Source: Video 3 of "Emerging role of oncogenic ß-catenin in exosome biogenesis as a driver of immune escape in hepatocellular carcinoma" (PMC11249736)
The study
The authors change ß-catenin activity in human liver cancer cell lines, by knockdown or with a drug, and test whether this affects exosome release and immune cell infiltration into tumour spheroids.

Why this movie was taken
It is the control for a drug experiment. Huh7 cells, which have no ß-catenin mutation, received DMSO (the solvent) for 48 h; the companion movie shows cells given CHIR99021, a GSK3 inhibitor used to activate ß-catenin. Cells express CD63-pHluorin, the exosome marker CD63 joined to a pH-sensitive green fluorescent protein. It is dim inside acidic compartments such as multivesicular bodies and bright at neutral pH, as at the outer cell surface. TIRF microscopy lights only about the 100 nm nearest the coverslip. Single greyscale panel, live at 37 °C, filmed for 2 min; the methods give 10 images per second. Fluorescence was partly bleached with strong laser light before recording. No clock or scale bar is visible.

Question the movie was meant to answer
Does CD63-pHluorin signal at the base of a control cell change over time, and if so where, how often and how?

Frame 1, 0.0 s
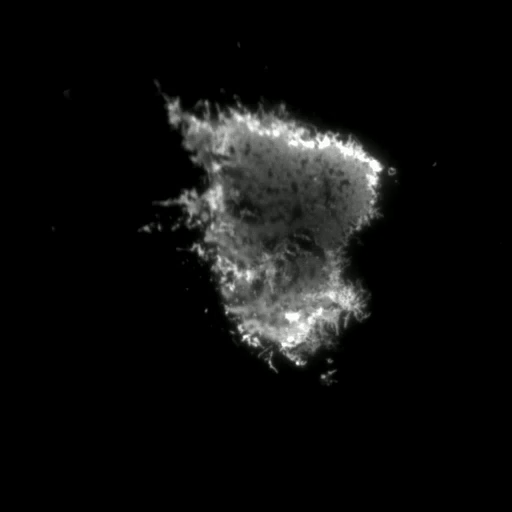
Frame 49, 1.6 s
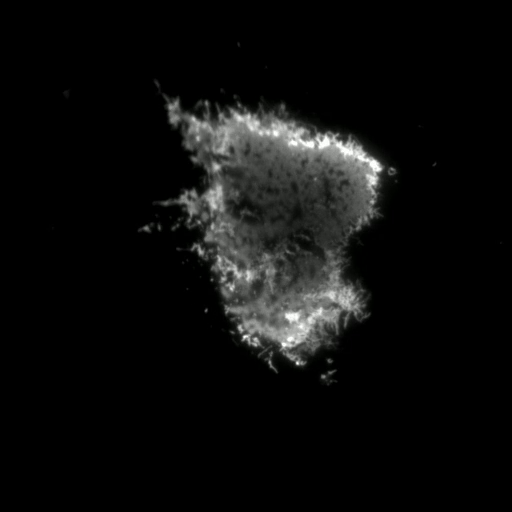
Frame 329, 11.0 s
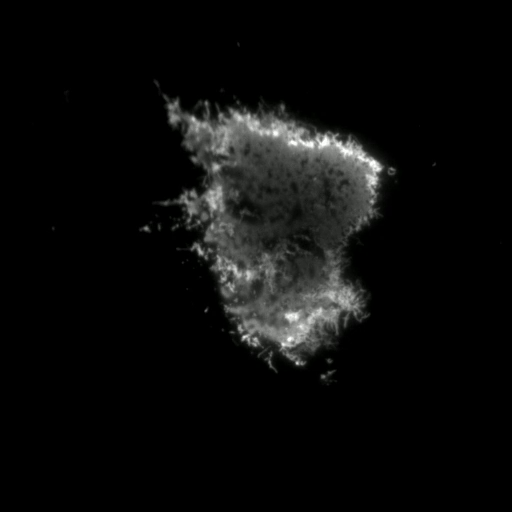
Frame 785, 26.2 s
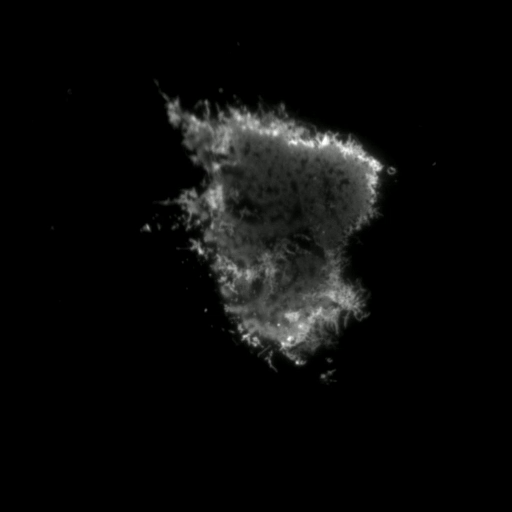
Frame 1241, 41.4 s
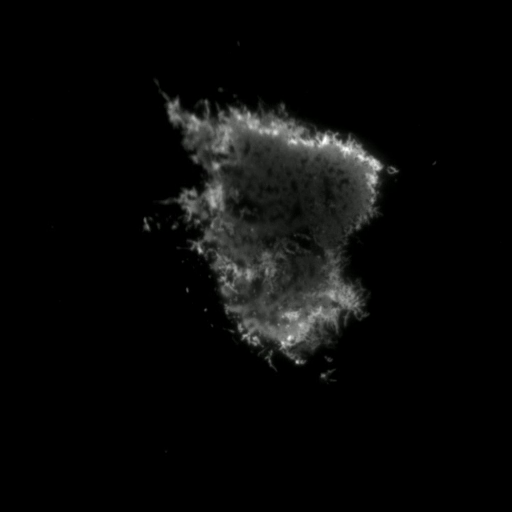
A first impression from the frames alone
Neighbouring flashes lose their bright phase alike, but one leaves an immobile residue for about 18 s. Both spots are bright at 13.7 s. At 17.1 s the one nearer the narrowed region is clearly the stronger, and a faint punctum stays at its site at 20.5, 24.0, 26.2, 27.4 and 30.8 s; its neighbour is essentially gone. The notes give similar half-times and haloes for both. Fast loss plus a long stationary remainder fits membrane CD63 diffusing away while exosomes or a CD63 cluster stay attached. This suggests that the half-time misses the informative part: the residue fraction could separate exosome-bearing carriers from carriers without retained cargo.

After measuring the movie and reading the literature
Both neighbouring flashes leave a fading spot
Two neighbouring flashes of an exosome marker fade at nearly the same speed at first, and both, not just one, leave a fixed spot for tens of seconds, one about twice as strong as the other; about half of the flashes measured (51 of 103 in four cells) leave a spot this sharp and still.

When a compartment carrying CD63 opens at the base of a cell, its pH-sensitive tag lights up. CD63 in the compartment's outer membrane can spread into the cell surface, while CD63 on exosomes or in clusters may stay. The first reader saw two neighbouring flashes fade alike, after which only one left a lasting spot.

What cannot be settled comes first: an acid wash, a luminal marker and a pH-insensitive tag are needed to identify the remainder, and none is available here.

The pair is real. A opened at 11.2 s and B at 12.6 s, with nothing at either place before. Their fast time constants were 1.5 and 1.4 s, with a halo spreading outwards. At equal times after its peak A kept about twice B's share: 16% against 7.5% at 10 s and 14% against 6.5% at 18 s.

The all-or-none part is wrong. B also keeps a fixed, sharp remainder, 9.5±0.8 grey levels at 37-43 s; A's is still visible at 47-55 s.

Nor is A unusual. By intensity, 28 of 32 isolated flashes in this cell lie above null sites at 10 s, with A at the 44th percentile and B at the 12th. By a stricter test, a sharp spot that stays within 1 px, the count is 17 of 32, and 51 of 103 over four cells, against 1 of 206 null sites. So about half, not all, are shown to leave a fixed spot. Free spreading alone fits poorly: it should have broadened spots nearly three-fold here, yet their width did not grow, and its decay law was preferred in 1 of 31 flashes.

Evidence for two kinds of carrier is lacking rather than disproved. The main fits favour one broad class, but a log-scale fit of all 32 favoured three, weak two-class preferences appear in other movies, and small gaps would be missed. In the HepG2 control a clear two-part decay held in only 8 of 18 flashes. Half-time and remainder are correlated (r=0.63), so half-time is not blind to it.

The best reading is a mobile share plus a locally held share, varying between openings. The held share may be exosomes, a CD63 cluster or an unflattened carrier; ordinary receptors also persist. Bleaching may set its fade rate.

The source paper plots event frequency, and its example ends at 0.4 s. Long-lived CD63-pHluorin events were linked to stuck vesicles in HeLa, and persistence has been used to measure tetherin-dependent retention in MelJuSo. What remains is a modest count in liver cancer cells.

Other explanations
1) CD63 cluster or incompletely flattened carrier membrane without exosomes, about 0.3. For: persistent clustered delivery of ordinary receptors (PMC4217495, slow half-life ~17 s) and semi-persistent structures (PMC5525284). Nothing in one green channel excludes it.
2) Narrow or re-closing pore with slow release, about 0.2. For: smooth slow decay. Against: the early halo shows rapid escape of much CD63.
3) A was two near-simultaneous openings, about 0.1 as cause of the A/B difference. For: its first frame is centred 1.1 px from the later spot. Against: the remainder sits at the second position; A is ordinary for the cell.
4) The slow tail is only free diffusion. Disfavoured: see width and hyperbolic tests above.
5) Later opening of B, pre-existing spot, drift or background bleaching explains the A/B contrast. Rejected by matched times, flat pre-history, registration and two corrections.
6) Photobleaching of a fixed pool sets the fade rate. Not excluded: A's remainder falls about 60% in some 22 s, faster than the cell interior as a whole. So the slow time constant should not be read as a release or detachment time. It does not explain the A/B difference.

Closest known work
All read as keyword passages, not in full. Nearest in use: PMC12712889 (opened), which measures CD63-pHluorin persistence after fusion in MelJuSo cells as exosome retention and finds it significantly reduced with tethering-incompetent tetherin. Nearest in phenomenon: PMC5839777 (opened): HeLa CD63-pHluorin events last 106.55 s on average against 2.12 s for VAMP2; stuck or trapped exosomes proposed, trypsin-released vesicles found, but tetherin knockout made no difference. Both use whole-event duration, not a two-part fraction, and other cells.
PMC6080937 (opened): MVBs stay fused >10 min after calcium stimulation. PMC5525284 (opened): mobile plus semi-persistent cargo, TfR and Langerin. PMC4217495 (opened): transient and persistent receptor delivery. PMC7190671, PMC11605659 (opened): exosome deposits; slow CD63 release.
Left as new: a per-event retained fraction in four liver cancer cells, with the initial loss matched at two neighbouring sites.

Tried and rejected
Pre-existing spot; drift; unequal elapsed time; background bleaching; free diffusion as sole cause of the tail. Two discrete classes: not supported, but not excluded for gaps below about 0.15-0.2, and some log-scale fits favoured more than one class. A box-based debris drift measurement failed (-0.75 everywhere) and was replaced by centroids, some of which were unusable. Treatments were not compared: one cell per condition and different brightness.

